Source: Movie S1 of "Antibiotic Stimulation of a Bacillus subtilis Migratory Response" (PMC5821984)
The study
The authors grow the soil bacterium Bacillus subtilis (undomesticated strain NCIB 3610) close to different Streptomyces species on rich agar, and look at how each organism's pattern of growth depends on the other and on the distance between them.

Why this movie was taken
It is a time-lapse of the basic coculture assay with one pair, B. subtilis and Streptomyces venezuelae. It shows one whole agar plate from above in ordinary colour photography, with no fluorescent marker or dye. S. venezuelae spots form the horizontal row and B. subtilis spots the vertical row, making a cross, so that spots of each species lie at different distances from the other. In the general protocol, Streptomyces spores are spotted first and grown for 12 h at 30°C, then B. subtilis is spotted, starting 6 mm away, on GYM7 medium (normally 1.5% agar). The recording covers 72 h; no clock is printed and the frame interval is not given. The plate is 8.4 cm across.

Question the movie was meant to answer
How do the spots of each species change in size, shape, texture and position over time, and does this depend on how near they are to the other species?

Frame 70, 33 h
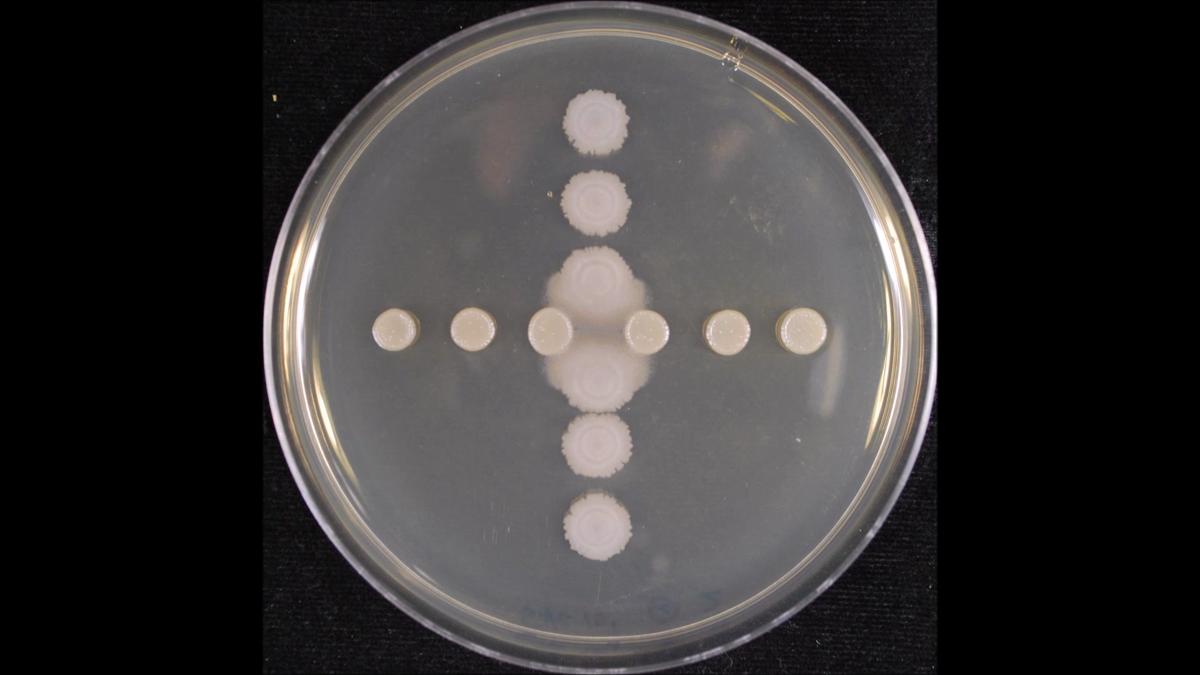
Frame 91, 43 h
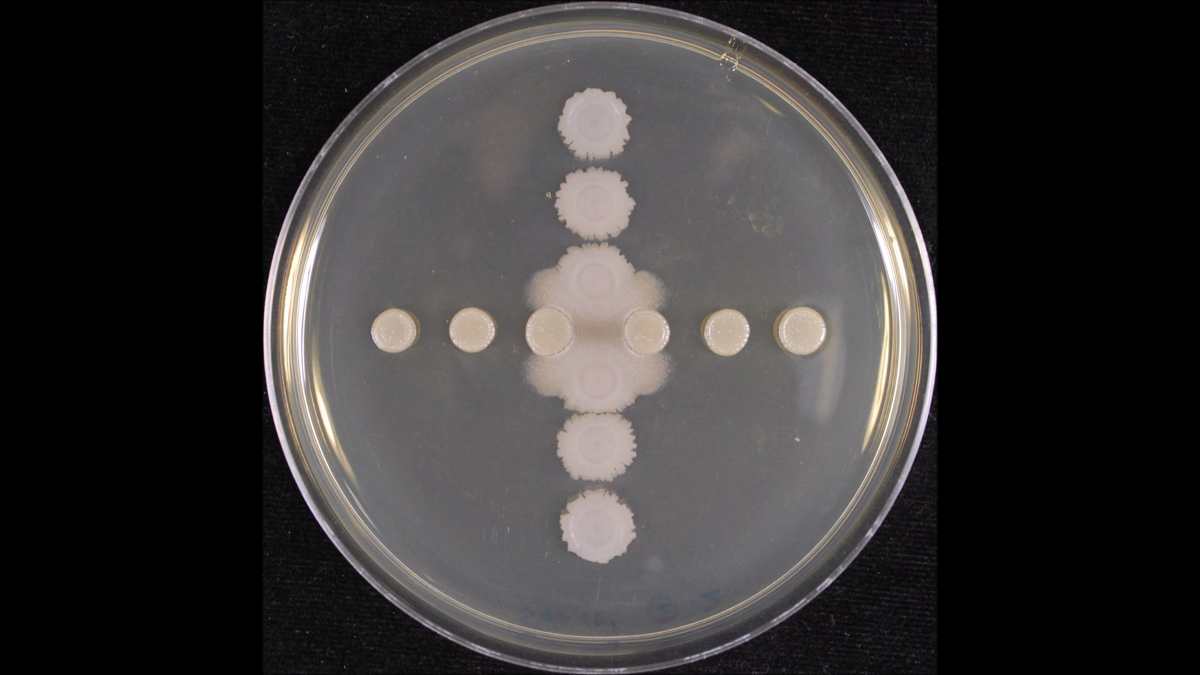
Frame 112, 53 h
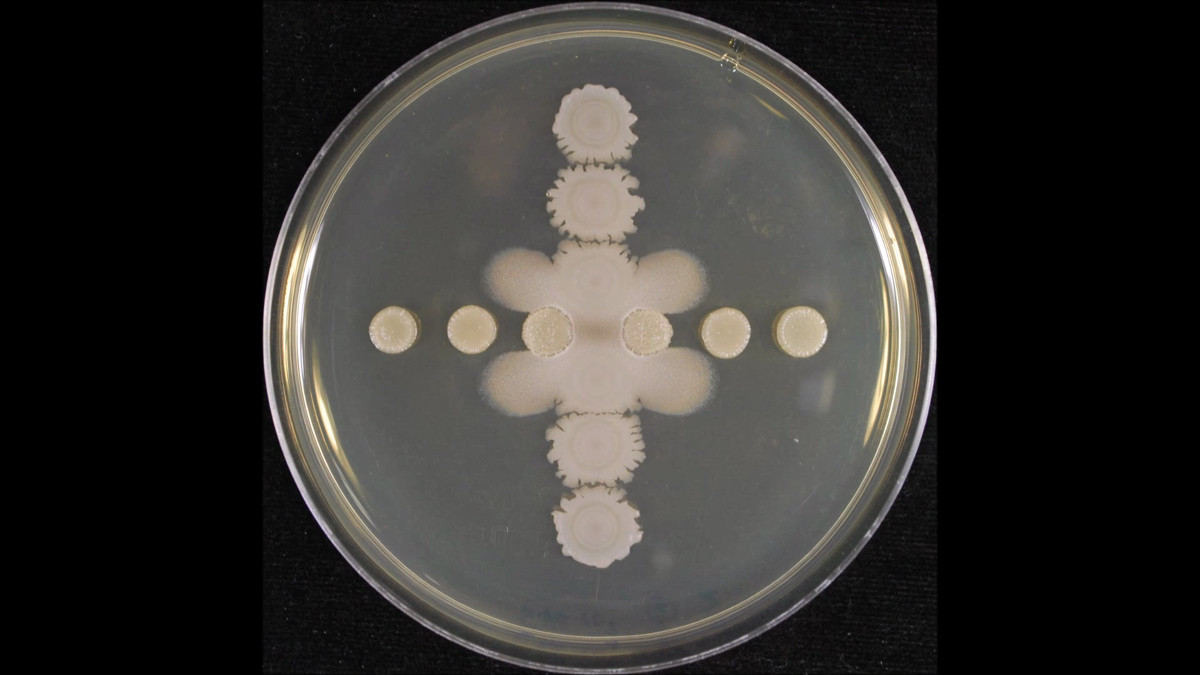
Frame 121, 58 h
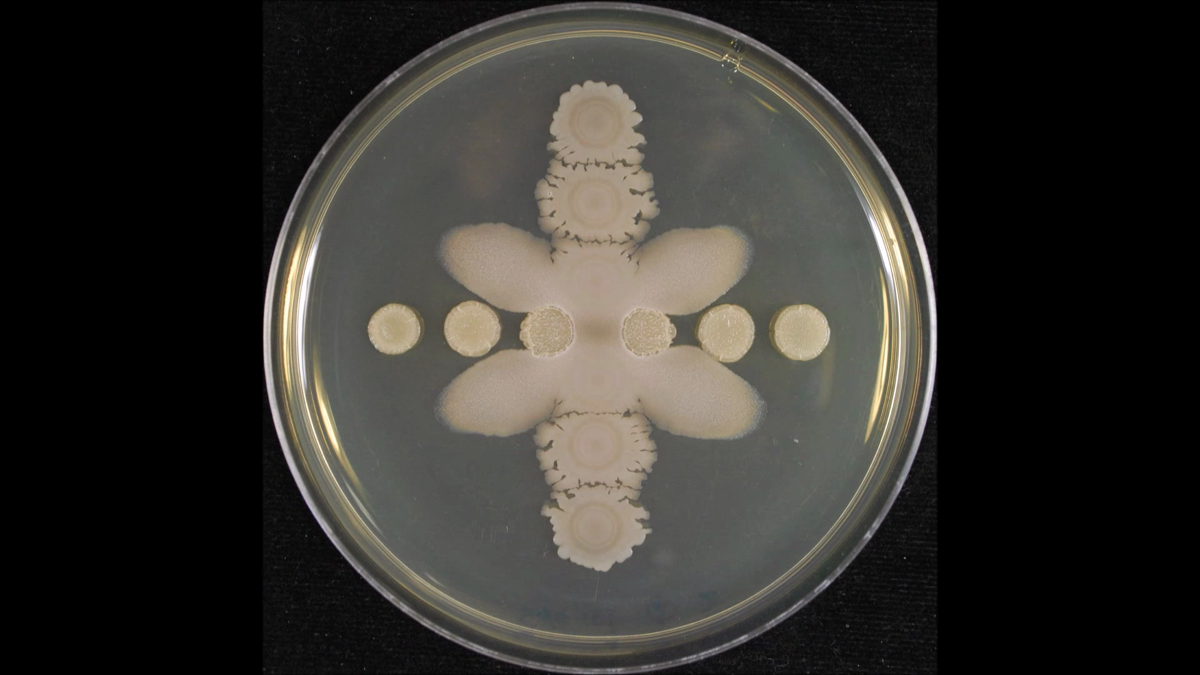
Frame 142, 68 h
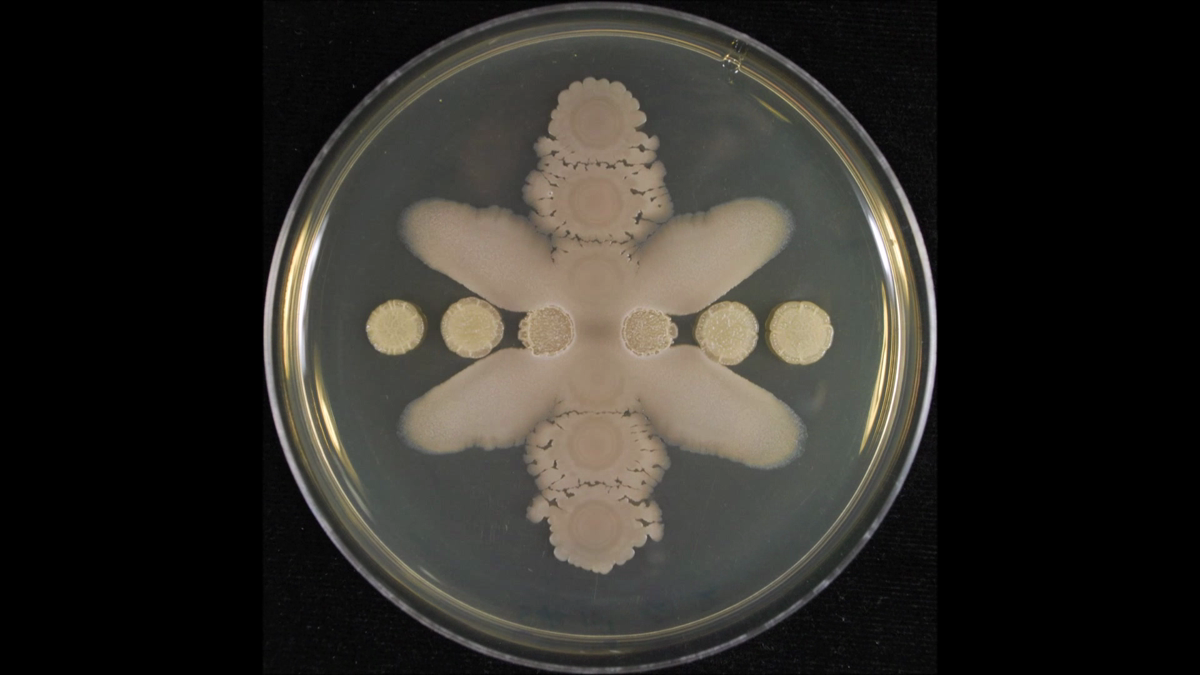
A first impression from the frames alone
B. subtilis colonizes one gap between S. venezuelae discs early but leaves similar gaps empty later. Seen: B. subtilis fills the agar between the two inner discs by about 33 h. From about 53 h its lobes pass on both sides of the comparable gaps between inner and second discs, yet those small windows are still clear at 72 h, even where nearly enclosed. The central gap is slightly wider and was entered head-on, so geometry is not identical. Inference: agar near the row may become hostile with time as an antibiotic accumulates or nutrients run out. A timing switch would explain skirting better than a fixed inhibitory distance.

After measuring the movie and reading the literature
Bacillus fills one gap early, leaves others empty
Bacillus overruns the agar between the two nearest Streptomyces spots early but later slides past the next gaps without filling them; the source paper already shows this and suggests that antibiotic builds up around the surviving Streptomyces spots.

What would settle the cause is missing: nobody measured antibiotic in the windows, placed fresh cells there, or used a chloramphenicol-deficient partner. What follows rests on one movie plate and a few published stills.

Bacillus subtilis fills the agar between the two innermost Streptomyces venezuelae spots early, then slides outward in four lobes that pass the next gaps without filling them. In this plate 1 of 1 central gap is filled and 2 of 2 inner-to-second windows stay clear. The fronts meet about frame 64. Window cores remain at bare-agar brightness to the end, while the same measure reads 63-80 in the filled centre. Window edges still creep in by 0.5-0.8 mm per side, and Streptomyces grows in too.

The first reading needs three corrections. The gaps are not closely matched: 6.4 mm against 3.7-3.9 mm. The hours are unreliable: lobes jump at four frame positions, and the antibiotic-free colony in Movie S2 jumps at the same ones; by comparison with Fig. 1B the merge was probably nearer 16 h than 33 h. And the lobes finally touch the second discs on 4 of 4 sides, so they do not keep a fixed distance; this also goes against the paper's wording that contact is prevented.

The best explanation is antibiotic dose. Chloramphenicol stimulates sliding near 1 uM and inhibits from about 4 uM. Fig. S3A is telling: two chloramphenicol discs, with no Streptomyces, give spreading lobes and an open strip between the discs, while weaker-acting chloramphenicol acetate gives a filled gap. Dose alone can thus decide the outcome, which weakens nutrient loss as the cause and also means a time switch is not required. For a timing part, Fig. 1A shows the inner-to-second gap filled at 40 h at similar spacing, and on 1.0% agar every gap is overrun, so such gaps are not permanently hostile. Among three other wild-type 1.5% plates the gap is open in two and filled in one. Time, width, distance and direction of approach change together, so this movie cannot separate a time switch from geometry.

The paper (PMC5821984) already reports this: text and movie legend describe attraction and then repulsion, the Discussion offers rising antibiotic as one possible explanation, and Fig. 7 draws the filled centre and the clear inner-to-second gap. The observation is sound; the timing interpretation is plausible but unproven; neither is new. Added here are only the measurements, the filled counterpart and the timing caution.

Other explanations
1. Geometry and source overlap without a time switch (about 40% as a substantial contributor; can coexist with the main model). For: centre 6.4 mm and entered head-on by two fronts; windows 3.7-3.9 mm, between two close sources and passed sideways; static antibiotic discs leave an open strip between them. Against as sole cause: Fig. 1A fills a gap of about equal spacing.
2. Nutrient depletion near the row (about 12%). For: late stall in a strip shared by two colonies. Against: Streptomyces still grows into the windows, and antibiotic discs with no competitor give a similar pattern.
3. Momentum or outward nutrient pull, so backfilling is slow (about 15%). For: tips advance while sides stall. Against: 1 uM chloramphenicol in the agar gives a near-round colony.
4. Physical barrier or surface condition (about 5%). Against: lobes reach the second discs' rims.
5. Fixed inhibitory distance: under 5% alone, since inner discs are contacted and second discs reached on 4 of 4 sides.
6. Optical artefact, a transparent film in the windows (about 3%): cores equal open agar, though a very thin film would be missed.

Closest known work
PMC5821984 (source; opened): same observation and same explanation by time and concentration; lacks only the gap measurements. PMC10983992 (MOB rules preprint, same group; passages read): same coculture, escape before antibiotic becomes inhibitory; no gap analysis in those passages. PMC13689557 (J Bacteriol 2026; passages read): stimulatory 1 uM and inhibitory 8 uM chloramphenicol; nothing on gaps in those passages. PMC4672918 (searched passages in a check, abstract): Streptomyces Mg1 lyses B. subtilis from a distance, mobile escape; different antibiotic. PMC10978900 (search abstract only): inhibitory zones between neighbouring colonies. Left as new: only measurements and a timing caution, no new biology.

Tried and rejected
Film or lighting artefact: window cores equal open agar, centre reads 63-80. Sudden bursts of sliding: rejected, since Movie S2's control jumps at the same four frame positions. Fixed halo round every disc: rejected by contact at 4 of 4 lobe-disc sides. The row half-width for Movie S2 failed in late frames through background choice and was replaced by a radial profile. Late brightness in the outer right strip is disc growth, not B. subtilis. Fig. 1A could not be measured in Python (no figure files in /data), so its spacing is by eye. In Fig. 1A, S. lividans and S. coelicolor plates are also open at the inner-to-second gap, but B. subtilis has not clearly passed it, so they do not test the claim. The 2% agar plate is open on the right and nearly closed by disc growth on the left, with short lobes, so it is weak support. Literature search for a general race gave no closer paper.

